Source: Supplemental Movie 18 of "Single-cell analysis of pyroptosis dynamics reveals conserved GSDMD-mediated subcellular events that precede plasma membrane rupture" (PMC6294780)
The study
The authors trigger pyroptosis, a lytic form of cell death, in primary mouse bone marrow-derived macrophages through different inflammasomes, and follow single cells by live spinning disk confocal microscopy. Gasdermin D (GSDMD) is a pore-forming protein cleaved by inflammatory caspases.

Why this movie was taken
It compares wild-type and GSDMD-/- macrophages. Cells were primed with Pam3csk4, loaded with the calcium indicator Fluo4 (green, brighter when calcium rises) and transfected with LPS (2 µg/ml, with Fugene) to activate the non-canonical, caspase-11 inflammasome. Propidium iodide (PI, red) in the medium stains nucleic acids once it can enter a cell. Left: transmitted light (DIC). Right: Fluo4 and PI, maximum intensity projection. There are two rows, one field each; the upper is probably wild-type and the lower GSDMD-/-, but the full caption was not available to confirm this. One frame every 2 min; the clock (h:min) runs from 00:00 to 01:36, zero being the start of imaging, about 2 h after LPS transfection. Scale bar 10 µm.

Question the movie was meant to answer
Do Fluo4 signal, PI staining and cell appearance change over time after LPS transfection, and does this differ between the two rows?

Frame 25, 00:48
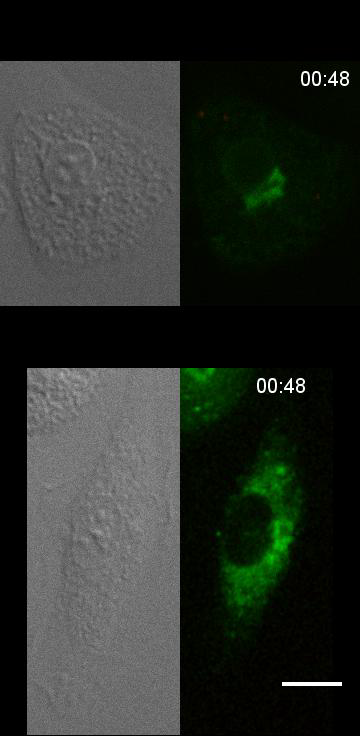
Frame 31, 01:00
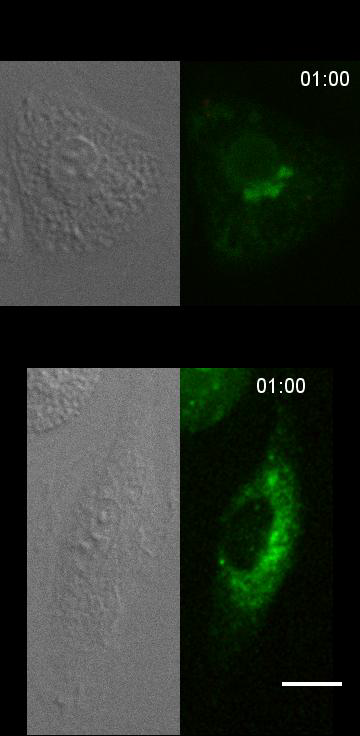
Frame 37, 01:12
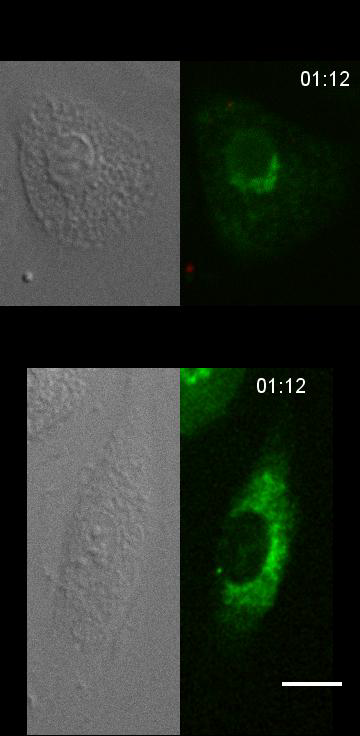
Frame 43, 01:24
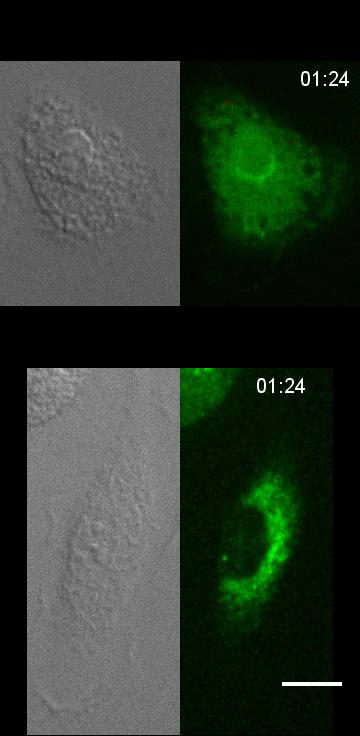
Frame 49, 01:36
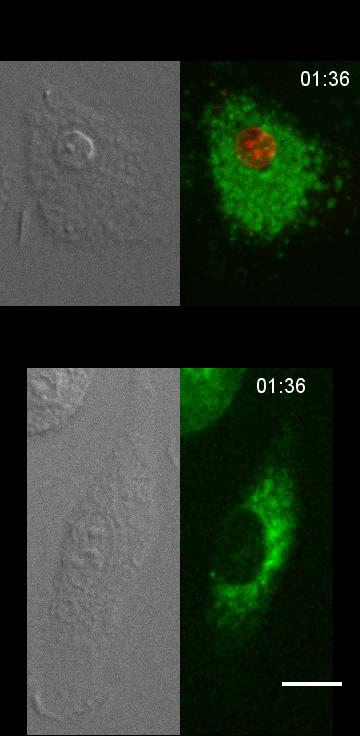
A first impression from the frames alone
Slow, accelerating nuclear Fluo4 rise about 25 minutes before the calcium surge, without PI entry. Frames: the nucleus shows only a faint rim of Fluo4 until about 00:52. It fills diffusely from about 00:56, climbs clearly after 01:12, and stays PI-negative through 01:22. Knowledge: free dye and calcium cross nuclear pores, so nuclear signal reports soluble calcium-bound dye better than cytoplasm crowded with dye-filled organelles. Inference: a long sublytic phase, with sparse pores held in check by repair and pumps, may precede collapse. Slow dye drift could explain the part before 01:12. Dye leaking from organelles, or a thickening nucleus in the projection, could add to the rest.

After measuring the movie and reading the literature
Calcium signal builds in nucleus before cell bursts
In the one wild-type dying macrophage shown, the calcium dye brightened slowly and at an increasing pace, in the nucleus and more weakly in the rest of the cell, for about 25 minutes before a sudden surge and membrane rupture, which is largely the early calcium entry the authors already plot for whole cells.

A macrophage dying by pyroptosis lets calcium in before it becomes leaky enough for propidium iodide. The question is whether the slow nuclear brightening in this wild-type cell is a real, long prelude. The decisive tests (calcium-insensitive dye, calcium removal, repair inhibition, more cells) cannot be run on this movie, so cause and mechanism remain inferred.

The brightening is there, in the one wild-type cell shown. Nuclear Fluo4, about 13.5 counts until 00:52, lifts off at 00:56-01:00, reaches 33 near 01:12, 57 by 01:18-01:22 and 105 at 01:24; PI is clear only at 01:28. Golgi spill, saturation and repeated frames do not explain it. The cytosol climbs almost together with the nucleus, so this is not a nucleus-first event, and the nucleus was never just a rim.

The control is weaker than it first looks. The raw GSDMD-/- nucleus also brightens, 1.86-fold against 3.58-fold, and looks nearly flat only after subtracting a rising background. Cells sat in medium containing 2.5 µM Fluo4, so drift is expected. What distinguishes wild type is acceleration: its nucleus and cytosol curve upward, while the GSDMD-/- nucleus, cytosol and neighbour rise linearly or decelerate. The wild-type nucleus also shrinks in outline; thickening could explain most of its excess over cytosol, but not the fourfold rise.

It repeats in at most one of two other movies: the LeTx cell brightens slowly while rounding up, the FlaTox cell jumps in one frame.

The core is already published. Fig. 8d shows a gradual mean rise from -24 to -4 minutes in 18 wild-type cells and none in 28 GSDMD-/- cells. Fig. 8a appears to show this same cell with a filled nucleus before PI. Suppl Fig. 8f shows the LeTx counterpart, rising before mean cell volume does and abolished by punicalagin. Suppl Fig. 14a cautions that most single cells rise abruptly after about -8 minutes and only a few climb for longer. Optogenetic GSDMD elsewhere gave the same flare, gradual-rise and lysis sequence, dependent on external calcium.

I conclude that this is early GSDMD-dependent calcium entry in a slow-course cell (about 60% for the accelerating phase; inference), superimposed on dye loading and amplified in the nucleus by geometry. Sparse pores restrained by repair are possible but untested. The unreported remainder is a nucleus/cytosol ratio change in one cell.

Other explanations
1. Nucleus rounding and thickening in the projection: estimated radius falls from about 30 px (frames 23-28) to about 23 (39-42), area down about 40%. At constant volume at most about 1.7-fold, close to the whole rise in nucleus/cytosol ratio (1.15 to 1.89) but not the fourfold nuclear rise, and the cytosol rises too. About 60% to explain most of the nuclear excess.
2. Continued dye loading: medium still held 2.5 µM Fluo4; Golgi, background and GSDMD-/- cells all brighten. About 75% to explain drift before 01:00. About 10% as sole cause of the acceleration, because GSDMD-/- drift is straight or decelerating.
3. Dye released from organelles: about 20% as a contributor. Golgi signal rises rather than falls; lysosomal decay 6-9 min before lysis is reported for LeTx and FlaTox, not tested here.
4. Focus, saturation or Golgi spill as main cause: under 5%.
5. A nuclear calcium signal ahead of cytosol: under 5%; both rise together.

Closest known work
Nearest: PMC6294780 (source, opened), same phenomenon as whole-cell MFI; it does not separate nucleus from cytosol.
PMC8748731 (passages opened): optogenetic GSDMD gives calcium flares, then a gradual whole-cell rise, then lysis, lost without external calcium; differs in activation, HeLa cells with a membrane-targeted sensor, no nuclear readout found.
PMC5682879 (passages opened): staged permeability in macrophages, small dyes first; no calcium imaging in passages read.
PMC13345548 (passages opened): GSDMD calcium influx, calpain and loss of ALIX repair; no nuclear time course in passages read.
PMC12501301 (abstract only): reversible GSDMD pores. PMC8467696 (abstract only): nucleoplasmic calcium mirrors cytosolic.
Left as new: only the nucleus/cytosol ratio change, in one cell.

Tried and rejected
Golgi spill: near and far sectors agree (22). Saturation and repeated frames: none (22). One exponential through the surge: underpredicts frame 43 (16). Flatness of the GSDMD-/- nucleus as sole control: weakened, it depends on background subtraction; replaced by the curvature test, which does not need it (36). First measure of Movies 15 and 16 (17) was contaminated by the scale bar and replaced (22). Half-maximum nuclear area (22) depends on contrast; the radial-edge estimate (29) was used and is approximate. Literature searches (18-21, 23, 24, 30, 31) found no paper on nuclear calcium before GSDMD lysis, but cover titles and abstracts in open PMC only.

